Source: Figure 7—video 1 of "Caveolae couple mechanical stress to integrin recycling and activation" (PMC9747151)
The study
The authors use mouse embryonic fibroblasts with or without caveolin-1, a protein needed to form caveolae (small pits in the plasma membrane), and test how caveolae affect integrins, the receptors that bind the cell to fibronectin, when cells are mechanically stressed.

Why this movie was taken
It is an example of the magnetic twisting method. Cells seeded on fibronectin-coated coverslips carry fibronectin-coated ferromagnetic beads, which bind integrins, and an oscillating magnetic field is applied to the beads. In the experiment, cells were fixed after twisting and stained for active β1-integrin around beads; that staining is not part of this movie. It is a single greyscale transmitted-light view that looks like phase contrast, with no fluorescent marker. The caption does not give the genotype (wild type or caveolin-1 knockout), and frame interval, field frequency, bead size and scale are not stated. No clock or scale bar is visible in the frames seen.

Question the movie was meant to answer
What do the beads, and the cells carrying them, do while the oscillating magnetic field is applied?

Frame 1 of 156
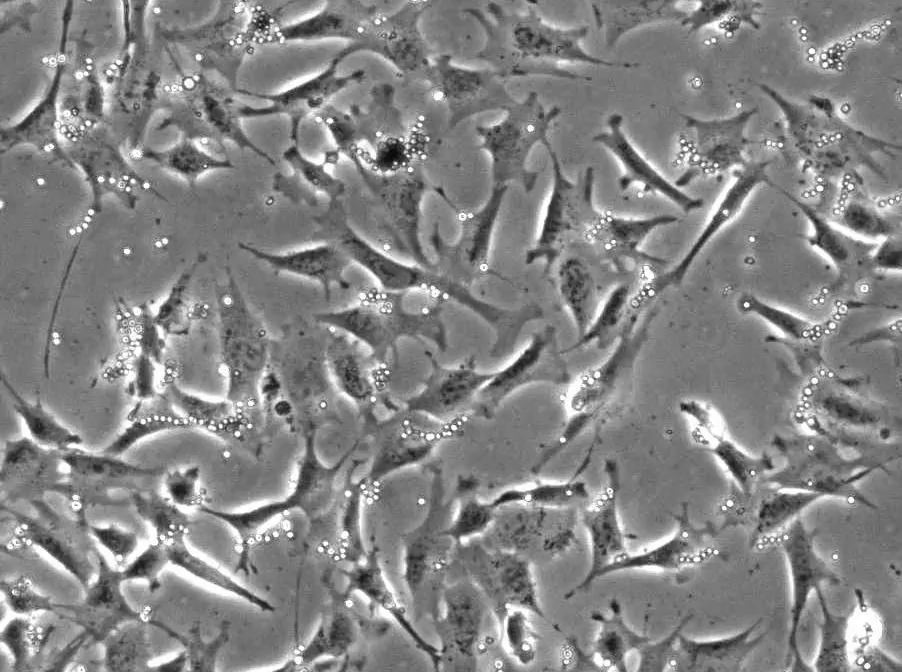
These mouse fibroblasts are attached and spread on fibronectin, and their integrins face two loads: the coverslip below and the fibronectin-coated beads on their surface. In fibroblasts generally, β1-integrins bind fibronectin outside and connect through talin and vinculin to actin, so a twisted bead pulls on receptor, membrane and cortex together. Caveolae are known to flatten under membrane tension and supply spare membrane. The study asks whether losing them changes how integrins respond to such force; this movie shows only the mechanical step, in cells of unstated genotype.

Most cells look well adhered, with spindle or many-pointed bodies, thin lamellae and long tails that imply contractile actin pulling against adhesions. A few compact, very refractile cells are probably rounded or poorly attached. Many of the bright, round beads sit on cells or along their margins, in clusters and rows, as along the arched cell at the lower left of the close-up. Those rows may reflect dipole attraction between magnetised beads, gathering by the cell, or both. Other beads lie on cell-free fibronectin and could serve as a comparison without a cell.

Contact alone does not prove integrin binding, and one frame cannot show whether the field is on. Bound beads should rock in place, restrained by their attachments, while loose ones should roll or travel.

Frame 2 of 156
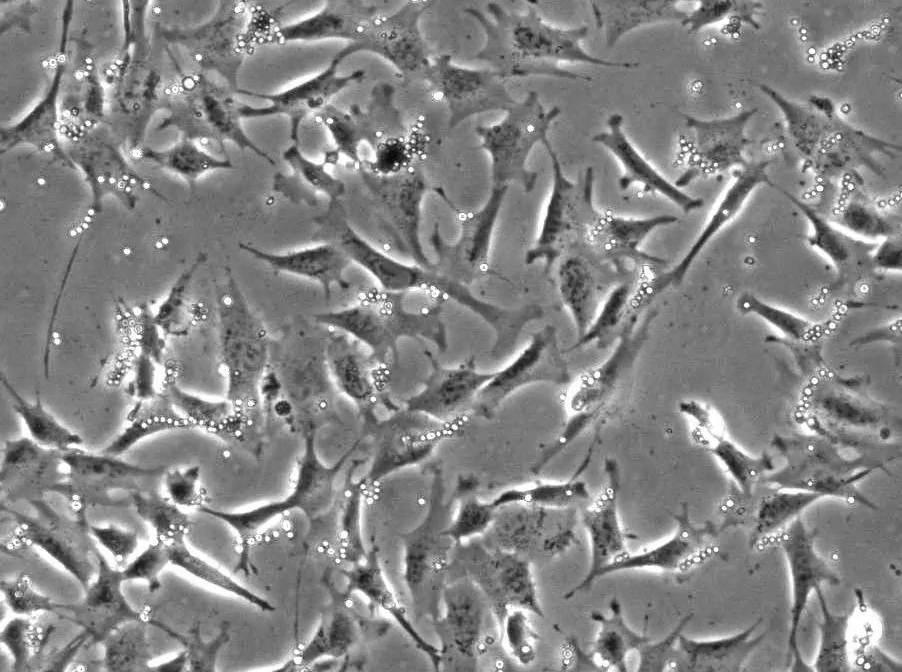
The beads are responding to a changing force while the fibroblasts hold still, so the field has probably changed direction or strength. Grouped beads moved most. The short row attached to the dark clump has swung down from its slant across the bright patch beside the clump and now points out level, with its outer beads blurred and the patch uncovered; a bent row on a cell at the lower right of the close-up has swung into a straighter line. Magnetic torque plus attraction between neighbouring beads would explain this, though two frames cannot show oscillation. On the arched cell the middle of the long row barely moved, while its end bead and the cluster at its other end shifted by about half a bead width. Tethering to integrins and cortex would allow that, but so would neighbouring beads holding the middle in line.

Cell outlines and tails are essentially unchanged, so adhesions to the coverslip are holding and any cell strain is local or small. Contrary to my earlier expectation, single beads on cell-free areas stayed put; they may be stuck to the coverslip, or spinning in place, which would be invisible for a round bead.

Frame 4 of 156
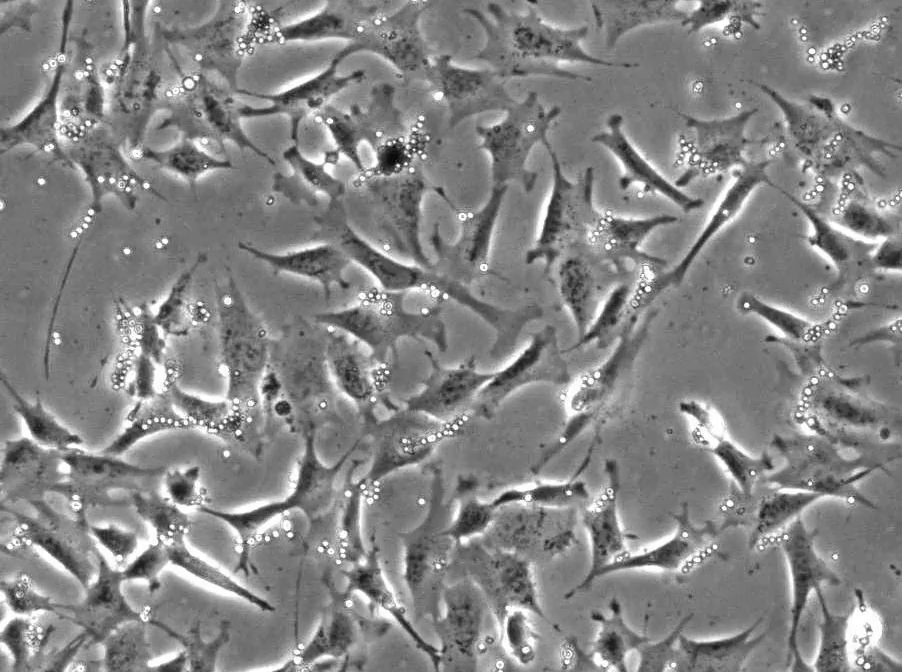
The beads have been carried further the same way, so the field is still driving them rather than letting them spring back. The row on the dark clump has passed through level and now points down from the clump's lower flank, onto the neighbouring cell: up, level, then down is one continuous swing of about five bead widths at its tip. A row that swings so far is probably held at only a few points, mostly through its neighbours, because the beads on the clump's other flank barely moved.

The beads along the left side of the tall refractile cell have swung in under it, and its side cluster has spread out, so separate groups answer the same drive. On the arched cell, both ends of the long row moved a little more while its middle stayed. The cluster beside the rounder cell kept its place; strong integrin–cortex anchorage could explain that steadiness, as could a weak magnetic moment or a cluster already aligned with the field.

A dark granule inside the cell beneath the clump has moved by roughly half a bead width as the clump tipped, so some force is reaching cell material there. Elsewhere the fibroblasts' bodies, tails and lamellae did not visibly move, and their substrate adhesions bear the load without detectable retraction.

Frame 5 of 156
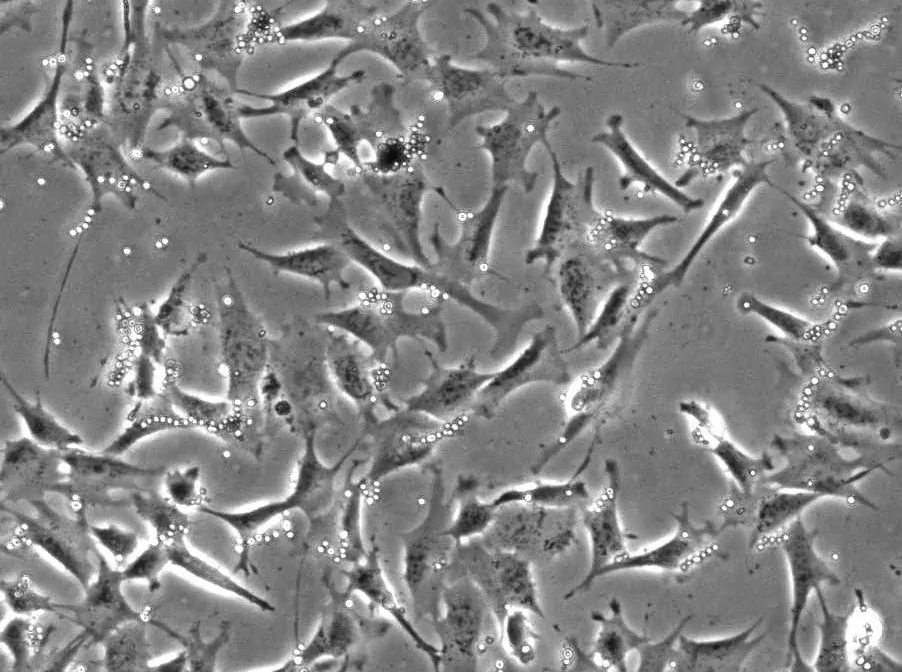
The beads are now swinging back, which is the first evidence that the field oscillates. The row that pointed down from the dark clump has risen to level, close to where it was in frame 2, with its outer beads blurred again, so the row is passing back through the middle of its path. A return like this is hard to explain by drift or cell crawling. The curled end of the row on the cell to the lower right has also risen, and the lower beads beside the tall refractile cell now form a more slanted file. Movie sampling could hide faster cycles, so the frequency cannot be read from this.

The beads come back without being lost, so something holds them. Integrin–cortex links could do this, but so could attraction to neighbouring beads, especially at the clump. The long row on the arched cell keeps its course, with small shifts at its ends, so restraint differs along one row as well as between groups.

The fibroblasts' tails and margins remain in place, and the granule beneath the clump has moved partway back. Cyclic strain is therefore present there but reversible and confined near the beads.

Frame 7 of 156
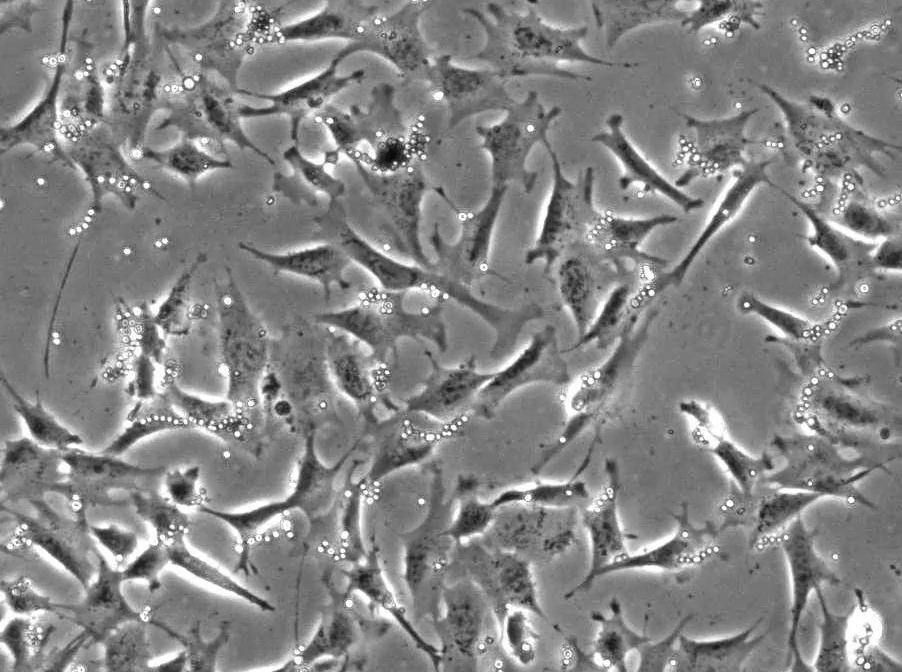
The field has brought the bead assemblies back to where they began, completing one recorded repeat of about six frames. The row on the dark clump again slants upward across the bright patch, as in frame 1. Across the frames examined it has gone up, level, down, level and up, so the upward and downward positions are opposite extremes of one swing. Sampling could still alias a faster field.

Several groups reach this extreme together: the row on the cell to the lower right bends again, the lower beads beside the tall refractile cell swing outward, and the small cluster on that cell's other side becomes compact and overlapping, perhaps by tilting out of the focal plane. Distant groups changing at once point to a shared magnetic drive rather than to each cell's own contractility.

On the arched cell the end bead of the long row and the cluster at its other end have also returned, having moved by nearly a bead width, while beads in the middle of the row moved far less. Fibroblast margins and tails still hold, with no visible spreading, retraction or detachment.

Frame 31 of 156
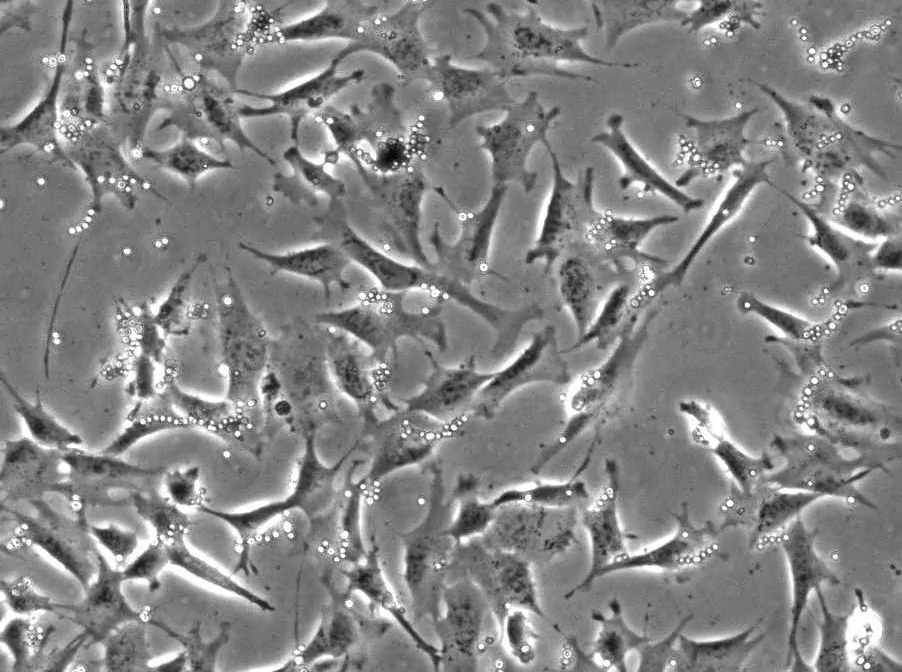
The magnetic field is still driving the beads, and the fibroblasts are holding them without visible yielding after several more repeats. At the matching point of each repeat, the moving beads come back to within a small fraction of a bead width. The assemblies keep their membership and territory: the row on the dark clump has not broken away, the tall refractile cell keeps its beads, and the long row still follows the arched cell. Their motion is therefore mostly recoverable rocking, with no evident ratcheting. Elastic recoil of integrin–cortex links could contribute, but a reversing field and bead–bead attraction could also restore positions without it.

The movers are a minority. Across the field most beads, including the cluster beside the rounder cell, shift by less than a twentieth of a bead width. They may be firmly anchored, poorly magnetised, or turning in place without showing it.

Fibroblast tails, bodies and margins are essentially where they were, so substrate adhesions bear the load without large-scale contraction or detachment. Integrin activation, adhesion reinforcement or caveolar flattening could be under way near the beads, but this unlabelled view cannot show them.

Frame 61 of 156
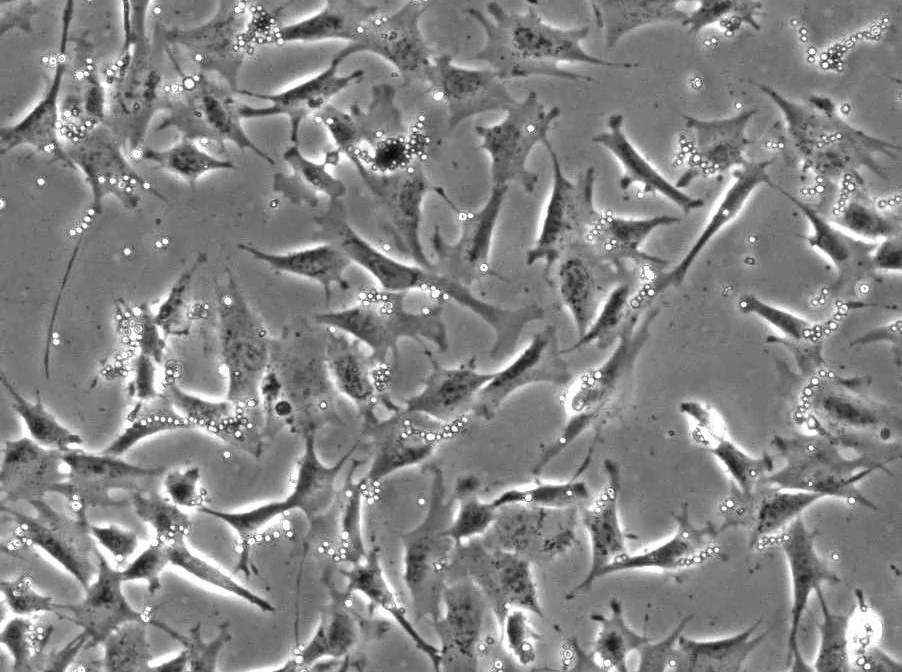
The rocking was disturbed during this interval and then began to recover. At frame 37 the row on the dark clump swung about one and a half bead widths higher than before, and on the return it hung over the bright patch instead of level below it. Its upward limit is back near the old one by frame 61. Other groups changed at the same instant, including a short chain of beads in a distant part of the field that took a new tilt, and every stationary cell and bead shifted by a small fraction of a bead width in that one step. A cause shared by the whole field is therefore likely, such as a knock to the stage or magnet or a break in recording. A single slipped integrin bond would not reach so far.

The fibroblasts kept their hold through it: margins, tails and bead groups stayed in place. In other work, cells reinforce adhesions and their cytoskeletal anchoring in response to actomyosin force (PMC7305319). Here the moving beads swing as far as before, so no reinforcement large enough to restrain them appears, although the clump's row is a poor test because few of its beads may touch the cell.

Isolated single beads on bare fibronectin stay put, so steadiness alone cannot identify integrin anchorage.

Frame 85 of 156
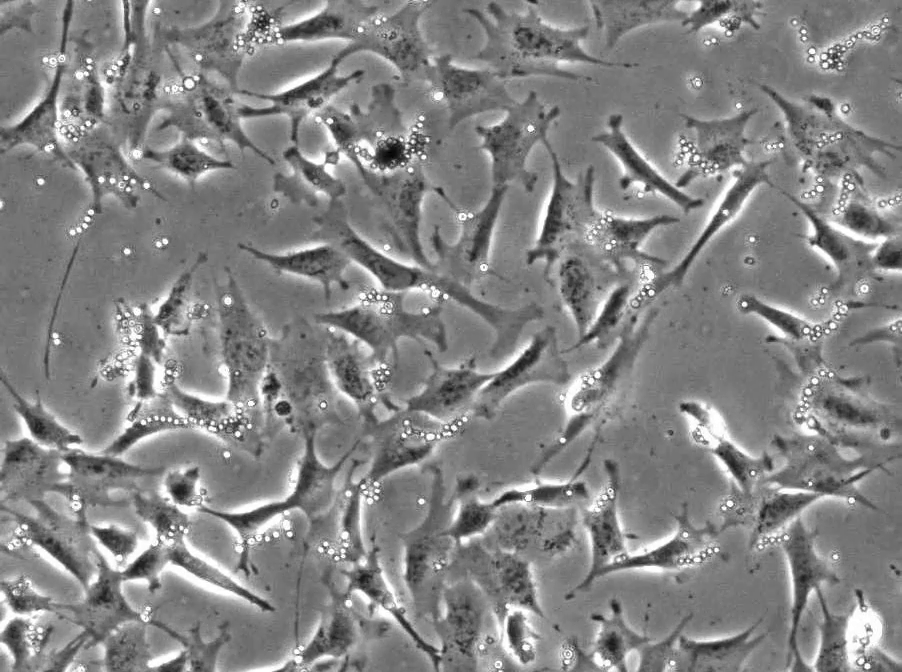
The bead–cell system is settling back into its earlier rocking, and the fibroblasts have neither yielded nor retracted. At the upward extreme, the row on the dark clump and the fanned lower beads of the tall refractile cell lie close to where they did in the last note, and the small field-wide offset left by the disturbance has shrunk but not gone. Recoverable motion of this kind argues against obvious bond failure, though magnetic restoring forces could mask small slippage.

The load moves more than beads at the clump. A bright, halo-like patch beside it is partly covered when the row swings up and exposed when the row swings level or down, so its appearance and loss are mostly a matter of beads passing in front of it. However, the clump itself rocks, and a dark granule inside the cell beneath it moves back and forth in time by about half a bead width. Local, reversible strain of cell material is therefore visible here, probably carried through the clump's contacts with the cell.

Elsewhere, cell margins and tails remain unchanged.

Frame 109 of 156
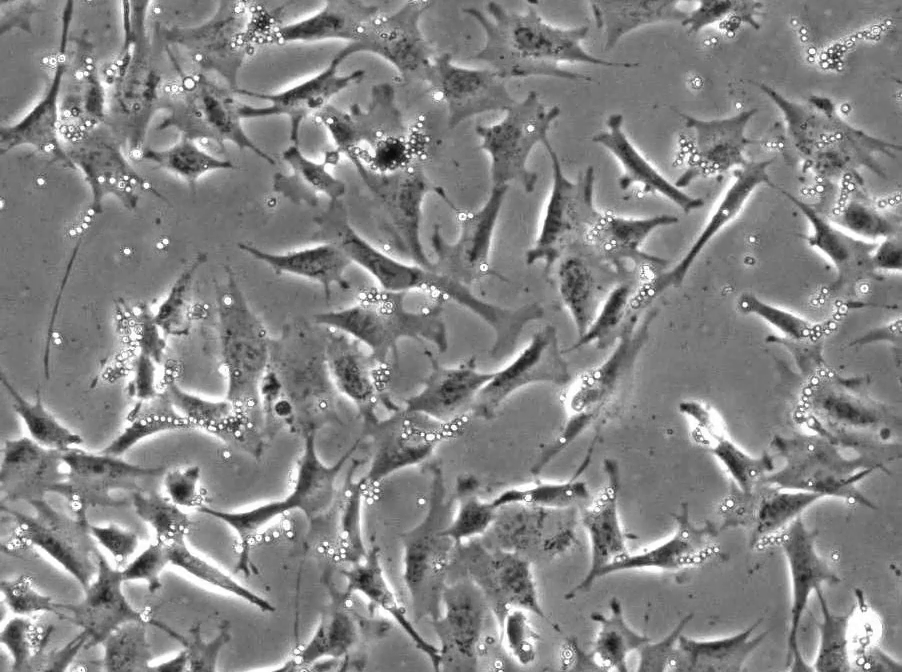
The fibroblasts and beads continue to recover toward their original rocking, with no visible detachment or retraction. With the row on the dark clump swung up again, that row, the fanned lower beads of the tall refractile cell and the arched cell's row lie almost where they did in the last note, and cell tails and margins are unchanged. The remaining field-wide offset has roughly halved.

The groups follow the field in step at this sampling. In the frame where the clump's row swings up over the bright patch, the tall cell's lower beads fan out and the row on the lower-right cell bends; in the frames just before, all three are at intermediate positions. Bead groups on different cells thus reach their extremes together, as expected if the field sets the timing. Cortical stiffness could still delay some groups by less than the interval between recorded positions, but no such lag shows here.

The granule in the cell beneath the clump still shifts back and forth with each swing, so the local strain has neither faded nor spread visibly. Any adhesion reinforcement or caveolar response remains invisible here.

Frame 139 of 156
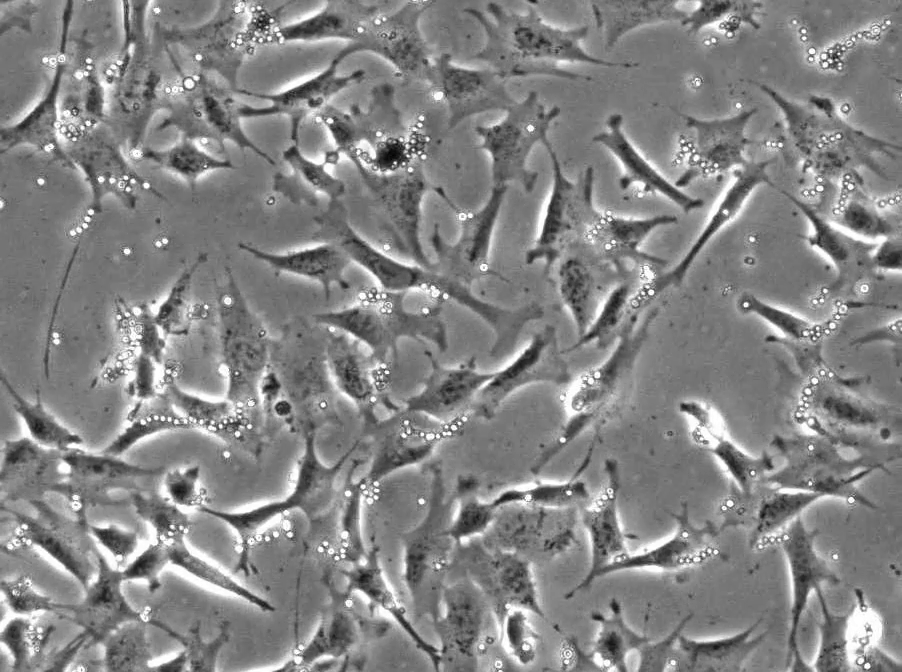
The fibroblasts still carry the oscillating beads without visible fatigue or adaptation, and the effect of the earlier disturbance has almost disappeared: bead groups keep their members, and tails and margins hold their original positions. The tall refractile cell's lower beads return to nearly the same fan. Across the moving beads, the typical swing is as large now as in the first repeats, so whatever holds them has neither loosened nor stiffened detectably. That fits elastic integrin–cortex tethering, though magnetic forces between neighbouring beads could give the same stability.

At the dark clump, the bright patch is exposed while the row hangs below and partly hidden once the row swings up across it, which supports my reading of a covered and uncovered gap or cell edge. The patch therefore says little about strain. The granule in the underlying cell says more: it is still pushed and pulled by about half a bead width as the clump rocks, so force does reach the interior of that cell, at least locally. Visible rocking alone still does not report how much force reaches integrins or membrane.

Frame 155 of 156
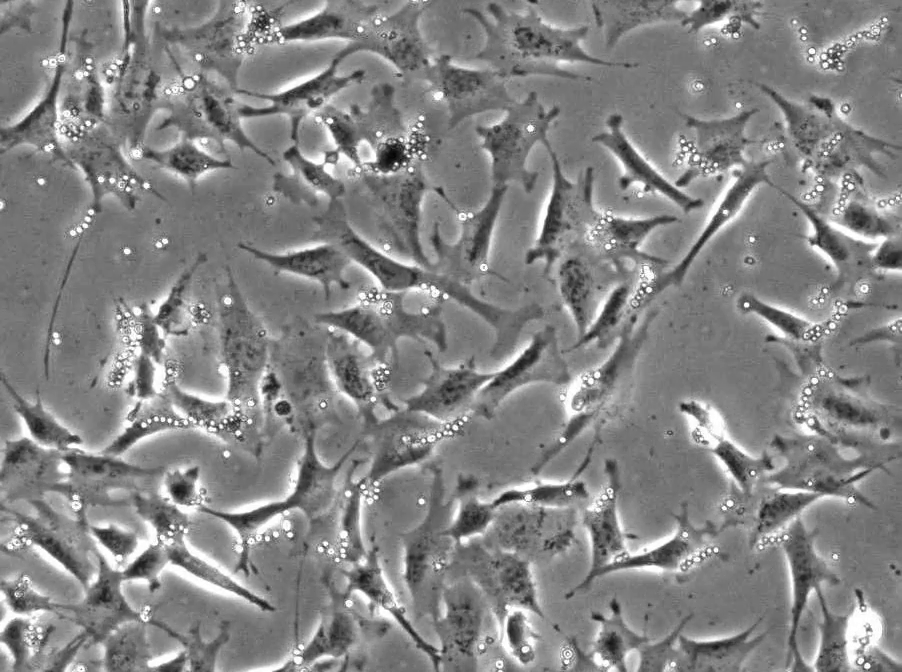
The fibroblasts end the sequence as they began it, well spread and anchored, while the field still swings their beads between recurring positions. Compared with the last note, the lower beads of the tall refractile cell have drawn from a fan into a slanted file, its small side cluster has opened from compact to spread, and the row on the lower-right cell has straightened. They occupied much the same positions one repeat earlier, so this is a change of phase rather than adaptation or slippage.

At the dark clump, the row now lies level and the bright patch is exposed; the patch is partly hidden when beads swing up across it, as before. The granule in the cell beneath still shifts with the clump, showing that local strain persists and remains reversible.

On the arched cell the middle of the long row hardly moves while its ends still swing by up to about a bead width, and cell tails and margins hold. The movie therefore shows sustained, reversible bead motion without visible detachment or retraction. Elastic integrin–cortex tethering probably contributes alongside magnetic attraction, but integrin activation and caveolar responses remain untested here.

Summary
Mouse fibroblasts hold fibronectin on two sides: the coverslip beneath and the magnetic beads above. In fibroblasts generally, integrins link bound fibronectin to actin, so twisting a bead loads receptor, cortex and membrane together.

The beads are already rocking within the first frames, with a recorded repeat of six frames, so 26 repeats fill the movie, though aliasing could hide a faster field. Bead groups nearly match at frames 1, 31 and 109, and again at frames 5 and 155. Most trackable beads move by less than a twentieth of a bead width. A minority, mostly in rows and clusters, swing further: the tip of the row on the dark clump travels about five bead widths, while the arched cell's long row swings by up to about one bead width at its ends and hardly at all in its middle.

The motion was disturbed at frame 37. Several distant groups changed path in the same frame as a very small shift of the whole field. The clump's row was near its old path by about frame 61, and the rest faded by about frame 139. Cell bodies, tails and margins stayed in place through frame 155, so substrate adhesions showed no visible failure. Integrin activation and caveolae were not visible.

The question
Mostly answered. Moving bead groups rock, bend, fan and refold in step, and keep their place and membership. Frames 1 and 4 show the opposite extremes: the clump's row points up across the bright patch, then down below it. The size of the swing is, on average, the same at the end as at the start. The cells stay spread, with no evident retraction or detachment. Local, reversible strain is visible at one site: a granule in the cell beneath the clump moves by about half a bead width with each swing.

The movie does not show which beads are integrin-bound or how much force they transmit. There is no field-off period, and frame interval, field frequency and genotype are unknown, so it demonstrates the method without testing caveolin-1.

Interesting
1. The disturbance at frame 37 reached many bead groups at once, so a shared cause such as a knock to the stage or magnet, a field change or a break in recording is more likely than a local bond slip. I am confident of the timing and extent, not of the cause. A recorded field trace and beads fixed to the glass would separate these.

2. Beads differ greatly in mobility, even within one row. Stronger integrin–actin anchorage could hold the still ones, but weak magnetisation, alignment with the field and neighbouring beads are equally plausible. Direction also matters: in other adherent cells, integrin-bound beads move less along stress fibres than across them (PMC7524734). I am confident of the difference only. Sparse single beads, rotated field directions and actin disruption would test it.

3. The granule moving beneath the clump suggests that bead torque reaches the cell interior over a few bead widths. It could be carried by the cortex, or pushed directly by the clump's underside. My confidence in the motion is high and in the route low. Fluorescent actin or mitochondria imaged around single beads, in cells with and without caveolin-1, would map how far the strain spreads.

